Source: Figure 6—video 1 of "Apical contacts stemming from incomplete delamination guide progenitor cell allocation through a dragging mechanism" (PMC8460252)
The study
The authors use live imaging and mechanical and genetic perturbation in zebrafish embryos to ask how dorsal forerunner cells (DFCs), the small group of progenitors of the laterality organ (Kupffer's vesicle), move during epiboly, and how they relate to neighbouring tissues, including the deep cell layer (DCL).

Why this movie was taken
It follows individual DFCs in an otherwise unperturbed Tg(sox17::GFP) embryo. GFP (green) marks DFCs and also endodermal cells; DFCs express it slightly earlier and more strongly, and are identified at early stages ahead of the DCL margin. Left and middle: the same GFP confocal z-stack maximum projection, with light blue tracks of two selected DFCs in the middle panel. Right: GFP merged with bright field, also with the tracks. Dorsal view, animal pole to the top. Starts at germ ring stage (5.7 hpf); printed clock 0 to 140 min. The caption gives 3 min between images, but the clock and frame count suggest about 2.5 min. Scale bar 50 µm.

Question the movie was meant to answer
How do individual DFCs move over time relative to the other DFCs and to the DCL?

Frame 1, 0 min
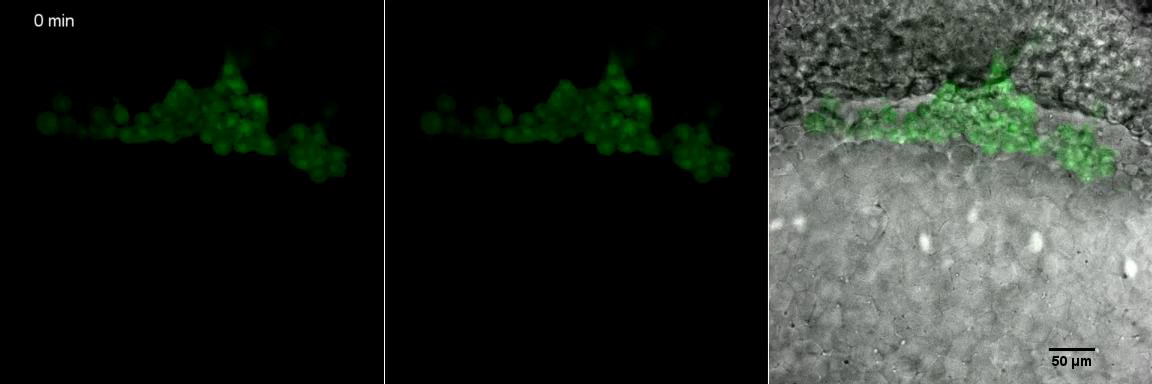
At germ ring stage the dorsal forerunner cells (DFCs) lie at the dorsal margin, poised between blastoderm and yolk, and epiboly has most of the yolk still to cover. From other work, DFCs arise from dorsal surface epithelium, the enveloping layer (EVL), and delaminate beneath it while keeping apical contacts with it. The EVL margin is in turn coupled to the yolk syncytial layer, whose actomyosin machinery helps pull it vegetally. DFCs could therefore be towed through these attachments, crawl on their own, or be carried by neighbours. They later gather into Kupffer's vesicle, whose cilia drive the flow that sets left-right asymmetry.

Here the sox17::GFP cells occupy the paler strip ahead of the dense, granular DCL margin, as expected for DFCs. They do not yet form one compact group: a main cluster several cells deep is flanked by a sparse string of cells on one side and a smaller, nearly separate cluster on the other. A peak of GFP cells overlaps the DCL edge; these may be lagging DFCs or early endoderm, which the reporter alone cannot separate. Following two individuals will test whether DFCs keep their places in the group and their lead over the DCL.

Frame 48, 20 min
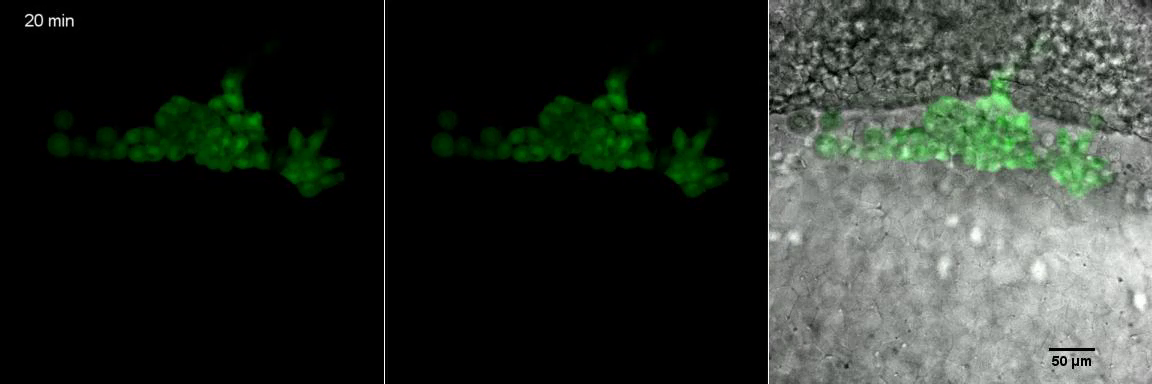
The DFCs advance slowly toward the vegetal pole while rearranging as separate groups, and they begin to edge ahead of the DCL. The front rows of the main cluster and of the smaller cluster move about 17 µm, the granular DCL margin only about 11-13 µm, so their lead grows by a few µm. The granular texture of the yolk stays in place, so this is real tissue movement and not drift of the whole embryo; the bright refractile spots that move vegetally are probably superficial material displaced ahead of the margin.

In the smaller cluster, rounded cells become tapered and splay outward, several pointing back toward the DCL. One of them bridges to a dim GFP cell at the DCL edge by about 15 min and has let go or thinned out of view by 20 min. They may be extending protrusions, or being stretched as the group moves while parts of them stay anchored, probably to the overlying EVL; GFP alone cannot tell. The sparse string draws slightly toward the main cluster, but the gap to the smaller cluster persists. The GFP peak still bridges the DCL edge, now on a narrower neck.

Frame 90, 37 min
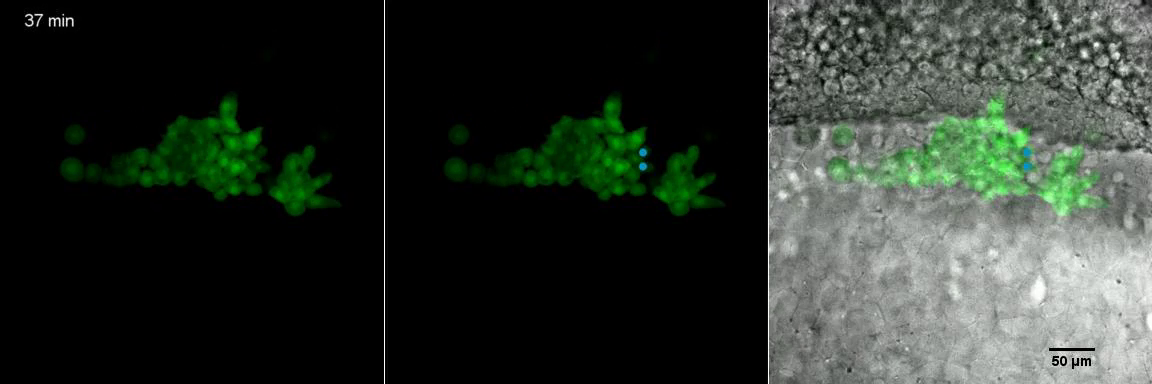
The DFCs are converging while they move vegetally. The sparse string draws toward the main cluster and the gap to the smaller cluster narrows, so the whole population spans slightly less of the margin. This is probably an early step toward one compact group, through DFC-DFC adhesion, convergence of the surrounding tissue, or both; the movie does not separate these.

The DFCs are also drawing ahead of the deep cells. The front of the main cluster advances about 25-33 µm, against roughly 15-20 µm for most of the DCL edge, while the granular yolk beneath stays in place. That difference is what one would expect if the DFCs are coupled to a faster-spreading layer than the DCL, such as the EVL, which is not labelled here. The cluster's outline turns from fairly smooth to knobby, suggesting that cells shift individually rather than as a rigid sheet. The smaller cluster keeps tapered cells pointing toward the DCL, and the GFP peak still overlaps its edge.

Tracking begins on two neighbours about one cell apart along the animal-vegetal axis, at the main cluster's flank facing the smaller one. Their later spacing will test whether DFCs hold their places.

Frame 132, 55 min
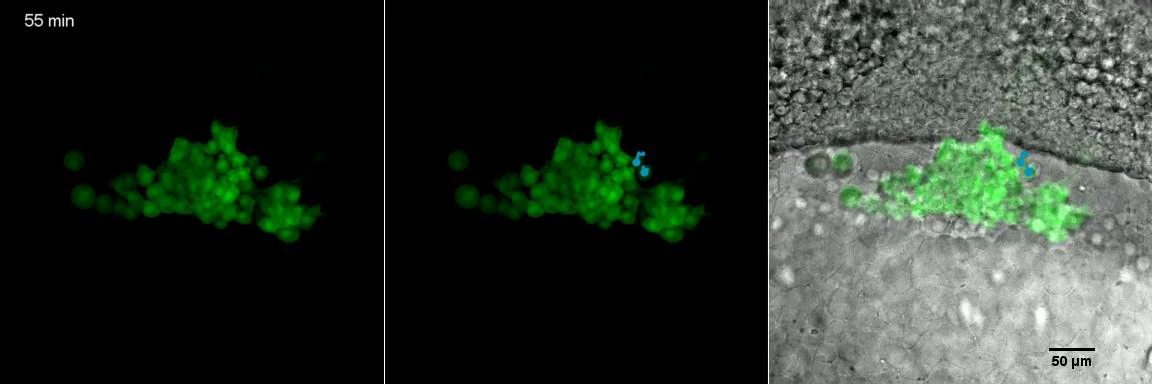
The DFCs now part company by position: the bulk of the population moves vegetally while some cells on the animal-side flank fall behind. The fronts of the main and smaller clusters advance about 30 µm over a stationary yolk, but the two tracked cells move only about 5-10 µm. They stay neighbours, yet end as rounded cells beside the main cluster rather than embedded in it, with the DCL edge closing in behind them. Weak adhesion to other DFCs or loss of EVL attachment, which would spare them the tow, could explain it; neither is visible.

Convergence continues. The smaller cluster shifts about 10-20 µm toward the main one, almost touching it, and its tapered cells shorten late in the interval. From about 52 min one of its cells sends a fine process back to a dim GFP cell near the DCL edge, so DFCs can reach toward cells outside their group. Gaps open between flank cells around 47-50 min and partly close by 55 min, so contacts are being remodelled. The GFP peak cells are not left behind: they advance with the group and overlap the DCL by about 12 µm.

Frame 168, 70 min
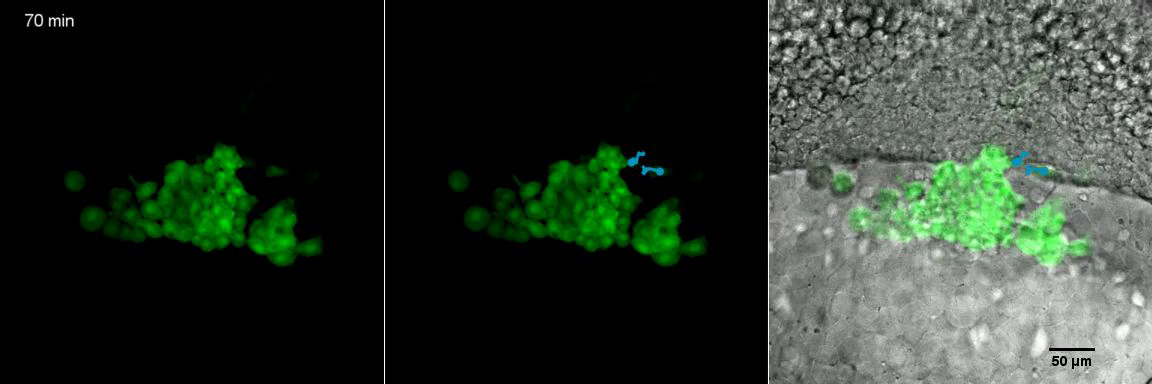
The deep cell layer (DCL) margin catches the two laggards, and they separate: DFCs cut off from the group neither hold its pace nor keep each other as neighbours. The main and smaller clusters and the DCL edge all advance about 20-25 µm, whereas the tracked cells gain no vegetal ground. Mostly after 65 min, one of them stretches into a dim spindle and slides about 15 µm sideways along the DCL edge, away from the cluster. The other stays against the GFP peak cells, a dim body tapering beside them. The spindle cell is probably crawling or being pushed by DCL cells rather than towed. Both cells lose about half their brightness between 60 and 67 min, as the DCL edge reaches them; GFP rarely turns over that fast, so they have probably slipped beneath deep cells. The faint streaks within the DCL are probably endoderm.

The main cluster compacts as the sparse string draws closer, but a narrow gap to the smaller cluster reopens, so convergence is not steady. The smaller cluster's fine process to the dim cell at the DCL edge is gone by about 60 min, and that cell is not drawn in. Small openings at the peak's neck suggest weakening contacts. The peak overlaps the DCL by about 15 µm.

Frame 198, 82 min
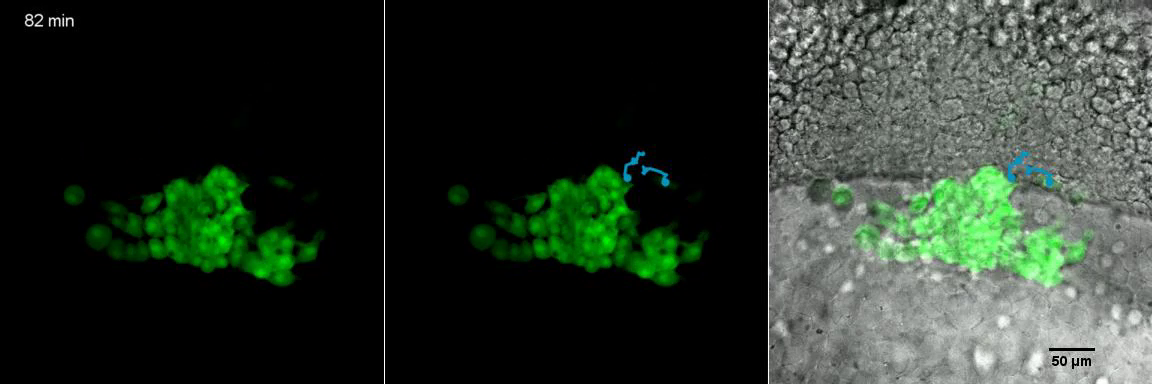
The two laggards now lie at or behind the DCL edge while the DFC group draws on. The one beside the GFP peak remains a dim body pressed against the cluster's rear flank, just animal to a bright neighbour that carries a fine pointed process. It moves about 17 µm vegetally, less than the 23 µm of the peak beside it, so it is slipping back along the flank even while it touches the group. Contact with other DFCs alone is evidently not enough to hold a cell's place. The spindle cell has no visible contact with the cluster. It gains about 11 µm, drifts slightly sideways, and the DCL edge passes over it, leaving it about 13 µm behind.

Convergence also advances: between 72 and 75 min the smaller cluster joins the main one by a bridge on the vegetal side, and the link lasts to 82 min. The smaller cluster meanwhile loosens, with holes and tapered cells, perhaps because it is being stretched. The main front advances about 23 µm, against roughly 15-21 µm along the DCL edge, a modest gain in lead. The peak still overlaps the DCL.

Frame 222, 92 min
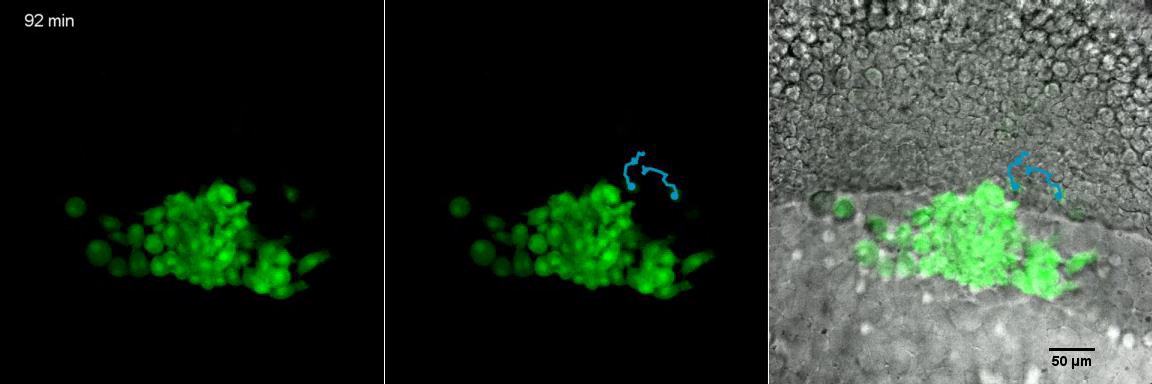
Both tracked cells keep losing ground to the DFC group and to the DCL edge. The cell beside the GFP peak separates from the cluster's flank and stands apart as a small, dim body from about 87 min, while the tapered cell next to it stays on the flank. It advances about 10 µm, against roughly 18 µm for the main front and 15 µm for the peak. The spindle cell moves about 15 µm vegetally, yet the adjacent DCL edge gains about 20 µm and is now some 20 µm ahead of it. It also moves about 10 µm sideways, away from the cluster, while the deep cells around it show almost no sideways movement. It is therefore probably crawling among them rather than being carried, unless it lies in a deeper layer than the one in focus.

Contacts among the other DFCs also remodel. The smaller cluster closes its holes and rounds up, while a tapered cell separates from its outer side and its link to the main cluster thins. Adhesion probably tightens locally before the whole population coheres. The peak still overlaps the DCL.

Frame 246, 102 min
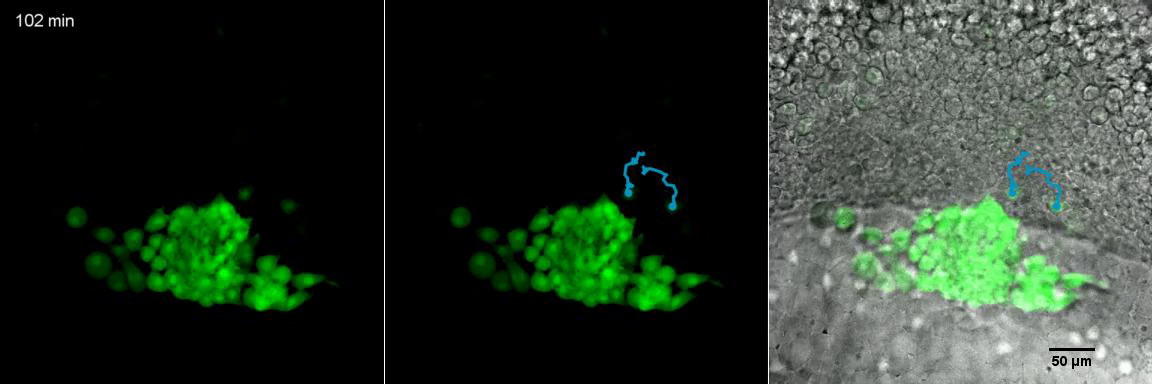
The two tracked cells sink deeper into DCL territory as the DFC group leaves them. The main cluster's vegetal front and its animal-side peak advance about 16-18 µm, and the DCL edge moves roughly as far. The tracked cell beside the peak gains only about 7 µm, so the peak draws level with it. The spindle cell, now smaller and rounder, gains about 12 µm, its sideways movement stops, and it ends about 26 µm behind the DCL edge. The deep cells around both advance somewhat more than either cell, about 15-17 µm, so the strays lag even their new neighbours. Both probably lack the attachments that tow the group, though these cannot be seen.

Convergence pauses: the population's width hardly changes, while the link to the smaller cluster thins and then partly re-forms. That cluster's separated outer cell returns to contact, yet extends a long thin process outward. In the sparse string, a large round cell is replaced by two smaller neighbours between 100 and 102 min, probably a division, so DFC number may still be rising.

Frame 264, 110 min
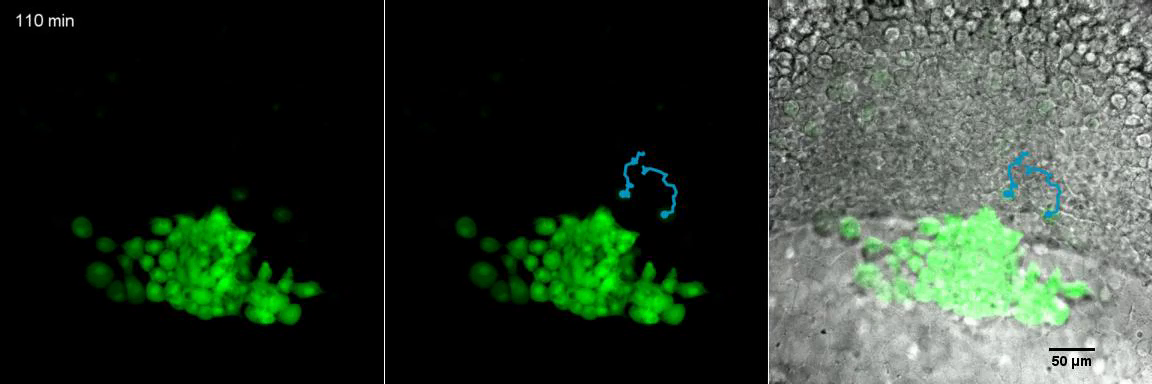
The two tracked cells are now clearly uncoupled from the DFC group, and one has stopped advancing altogether. The main cluster's peak and the adjacent DCL edge move vegetally by about 12-17 µm. The tracked cell beside the peak gains a few µm by 105 min, then slips slightly back toward the animal pole, so the rearmost DFCs overtake it. The spindle cell gains about 9 µm and falls to about 35 µm behind the DCL margin. Both veer dorsally, by about 4 and 9 µm, reversing the spindle cell's earlier outward drift. The deep cells around them move about 9-11 µm vegetally but only about 1 µm dorsally, and none of them turns back. Weak dorsal convergence of the DCL may therefore contribute, but the strays' detours are mostly their own, probably crawling, or belong to a deeper layer out of focus.

The smaller cluster keeps pace, but its outer cell loses the long process by 110 min. Two neighbours taper back toward the DCL, again suggesting protrusion or anchored stretching. Convergence gains little, and the junction with the main cluster stays narrow.

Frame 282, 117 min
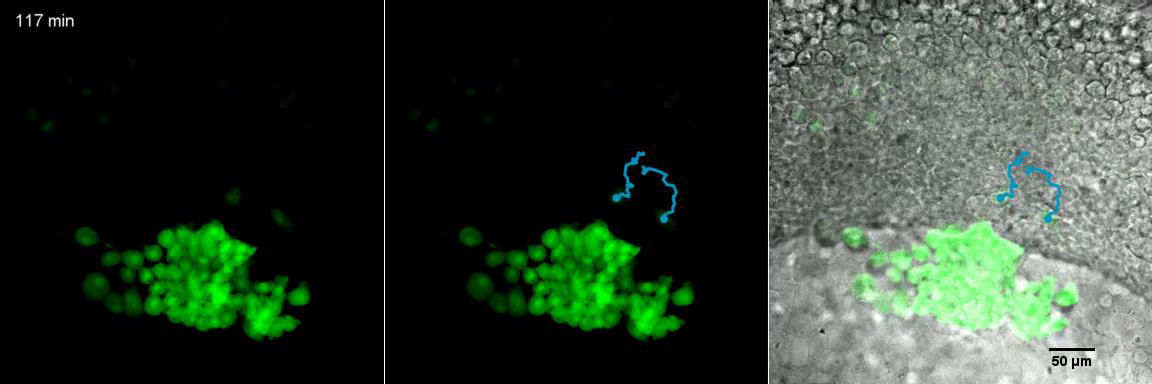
The DFC group keeps advancing without its two strays, which now move with a different bias. Both the front and the animal-side peak of the main cluster gain about 13-15 µm, with the DCL edge roughly keeping pace. The tracked cell beside the peak gains only about 4 µm vegetally but moves about 9 µm dorsally, whereas the deep cells around it move about 9 µm vegetally and hardly at all dorsally. The other gains about 4 µm and lengthens into a spindle with a fine tail by 115 min. A polarized shape and a course unlike that of their neighbours make crawling among the deep cells the likelier account. Scattered GFP cells deeper in the DCL, probably endoderm, become slightly easier to see.

Within the group, convergence proceeds by local contact changes. A round cell on the peak's flank draws against the main cluster. In the sparse string, a thin thread reaches toward the isolated round cell at its far end at about 115 min, so even that cell may be touched by others. In the smaller cluster, the processes pointing toward the DCL shorten, which suggests active protrusion and retraction. The outer cell rounds up and moves inward at 115-117 min, perhaps preparing to divide, and the narrow bridge to the main cluster holds.

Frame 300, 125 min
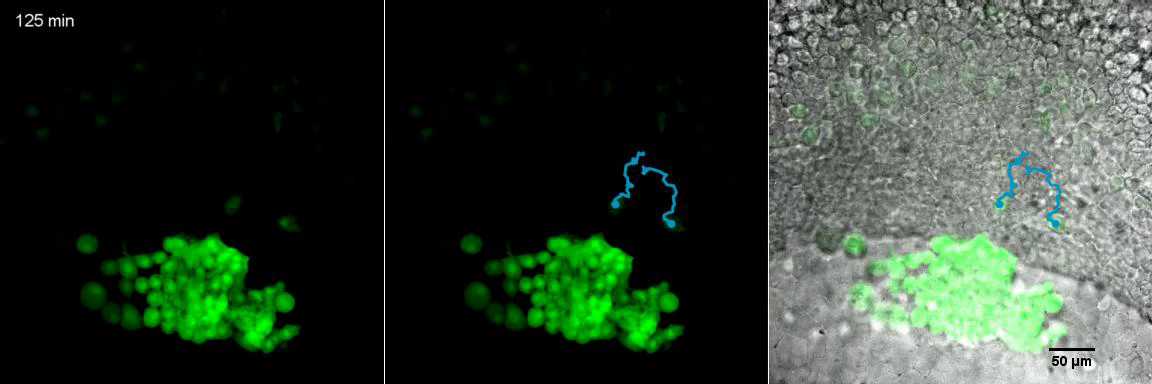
The DFC group tightens mainly from one side while its two strays fall further behind. The smaller cluster shifts toward the main one, its large outer round cell moving inward about 15 µm and regaining contact. The bridge broadens, so adhesion there is probably spreading, while the sparse string hardly converges. The peak flattens as its rear cells gain about 15 µm, slightly more than the vegetal front, which reduces its overlap with the DCL margin. The rear of the group is being gathered in rather than shed.

The tracked cells gain only about 6 µm each, widening their distance from the peak; the spindle cell is now more than 50 µm behind the DCL edge. It moves about 8 µm outward, mostly after 122 min, along its tapered end, while the deep cells around it shift slightly dorsally, the opposite way. Passive carriage does not explain that, so the "tail" may be a leading process of a crawling cell. The other stray stops its dorsal movement. A string cell meanwhile trails a fine process toward the DCL, either a protrusion or a lingering attachment.

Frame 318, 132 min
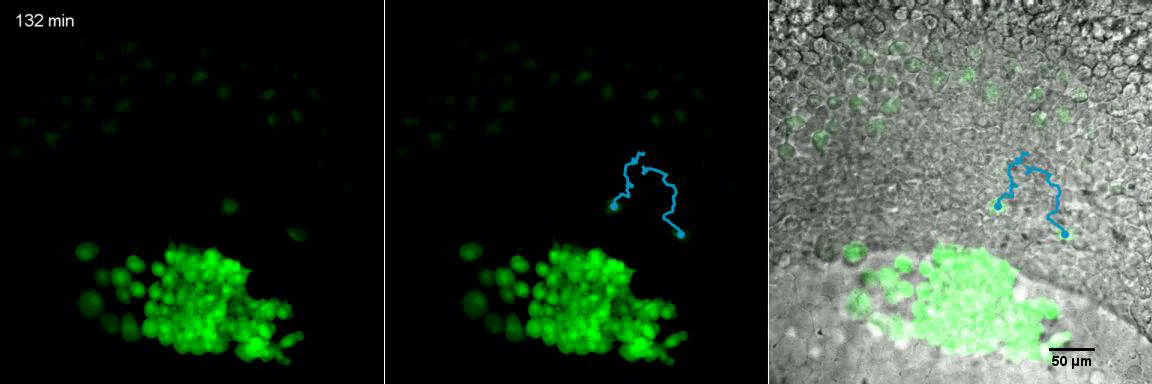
The two strays now behave differently, which strengthens the case that they move under their own control rather than being carried together by the deep cells. The one nearest the peak rounds up and nearly stalls at about 3 µm, while the peak advances about 11 µm and the deep cells beside it about 6 µm. The other moves about 12 µm vegetally and 11 µm outward along its long axis, mostly before 130 min, as a slim, dim spindle, while the deep cells around it move about 9 µm vegetally with no outward component. It was probably crawling: it matches the group's pace briefly but stays about 60 µm inside the DCL.

The group advances as a unit, front and peak alike, and the smaller cluster keeps its broad junction. Its large round outer cell elongates by 127 min and is replaced by two smaller neighbours, almost certainly a division. In the string, a cell tapers toward the DCL and gains only about 3 µm while its neighbour gains about 13 µm, opening a gap. By 132 min it has rounded and its process has almost vanished. It may have been held by a strained attachment or have been extending a protrusion; the reporter alone cannot tell.

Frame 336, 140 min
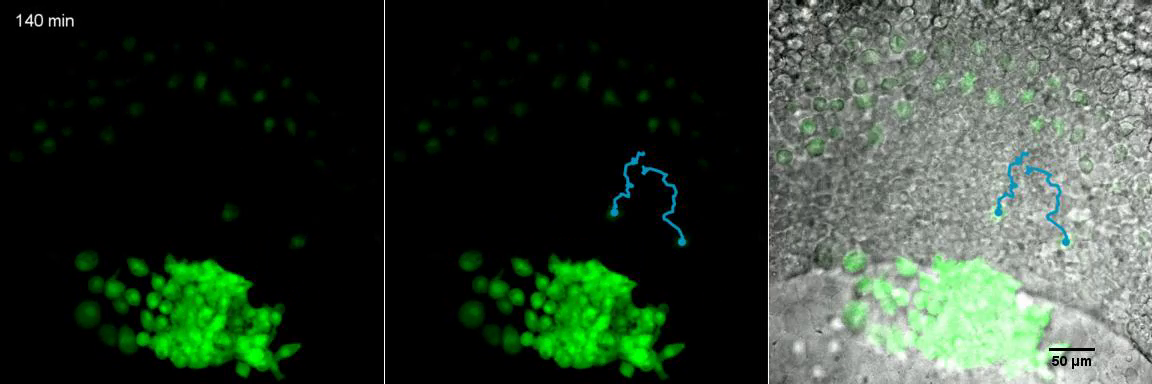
The DFC group keeps moving vegetally as a cohesive unit while the two strays remain uncoupled deep inside the DCL. The peak gains about 12 µm or slightly more and the strays only 5-8 µm each. Since tracking began, the strays have gone from near neighbours to about 80 µm apart, advancing roughly 65-80 µm against about 175-185 µm for the group. So individual DFCs need not keep their places. The spindle cell's outward run stops, and both cells now inch forward in parallel, nearly as fast as the deep cells around them at 8-10 µm, so for the moment they may simply be carried.

A string cell next to the main cluster gains only about 3 µm against about 13 µm for its neighbours, and the DCL edge reaches it. Its fine process toward the DCL lengthens by 135 min and is gone by 137 min, yet the cell still lags. A strained attachment that gave way should have freed it, so active protrusion fits somewhat better. Deeper DCL cells, probably endoderm, show stronger sox17::GFP.

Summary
Dorsal forerunner cells (DFCs) travel mostly as a loose but cohesive group just ahead of the deep cell layer (DCL) while epiboly moves the tissue vegetally. In other work, apical attachments link DFCs to the spreading extra-embryonic layers, and other DFCs follow through cell-cell contact (PMC12316458). That machinery is not visible here.

From 0 to 140 min the main cluster's front advances about 235 µm and the DCL edge on either side of it about 185-210 µm, over a yolk whose texture barely moves for the first 100 min. The lead of the front grows until about 80-90 min and then holds, partly because the cluster deepens along the animal-vegetal axis. The population also narrows across the margin, from about 330 to 280 µm by 55 min, and, after a pause until about 105 min, to about 245 µm by 125 min. The smaller cluster links to the main one at 72-75 min, remodels that bridge repeatedly, and broadens it by 125 min.

Two flank cells, tracked from 37 min, lag by 55 min. The DCL margin catches them around 70 min. One stays pressed against the cluster's rear flank until about 85 min, but slips back along it. The other is about 13 µm behind the DCL edge by 82 min and about 70 µm behind at 140 min.

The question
Most DFCs keep pace with one another and stay ahead of, or at, the DCL edge, while neighbours exchange contacts. The two tracked DFCs do not: they lose the group, are overtaken by the DCL margin and separate to about 80 µm. From 37 min they advance about 65-80 µm, against about 175-185 µm for the group.

The movie answers clearly for these two cells (frames at 55, 92, 117 and 140 min), but only partly overall. It does not show how common such detachment is or why it happens. The strays mostly advance less than the deep cells around them and move sideways by up to 11 µm at times when those cells do not. That favours crawling over passive carriage, but bright field shows one focal layer and projections cannot prove the strays' depth. In another movie of this study, a DFC labelled as detached wanders and ends within the DCL, while an attached one moves steadily vegetally.

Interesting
1. Two large round cells at the far end of the sparse string stay apart from the main cluster, yet advance about 110-130 µm from 55 to 140 min, while the strays do not. Contact with the main cluster may not be needed if a cell keeps its own attachment. Low to moderate confidence: one of them touches the string, and a thin thread reaches toward the other at about 115 min. Test: image ZO-1 and membranes, then laser-cut individual attachments or threads.

2. The strays lose about half their brightness between 60 and 67 min, as the DCL edge reaches them, and do not go on fading; the group's sox17::GFP roughly doubles from 37 min. So abrupt a change fits slipping beneath deep cells better than loss of the reporter. Whether they later keep DFC character or join the endoderm that lights up in the DCL is open. Test: photoconvert strays, follow their depth and fate, and stain for DFC and endodermal markers.

3. DFCs reach out to other cells by fine processes, with mixed results. The smaller cluster sends one to a dim GFP cell near the DCL edge at about 52-57 min, which is not drawn in; string cells extend others toward the DCL (125-137 min), and one bearer lags even after its process disappears. In another movie of this study, such protrusions contact distant DFCs and bring them closer. Here they may fail when the target is already beneath the DCL. Low confidence. Test: mosaic membrane and actin labelling, with Rac inhibited in single DFCs.

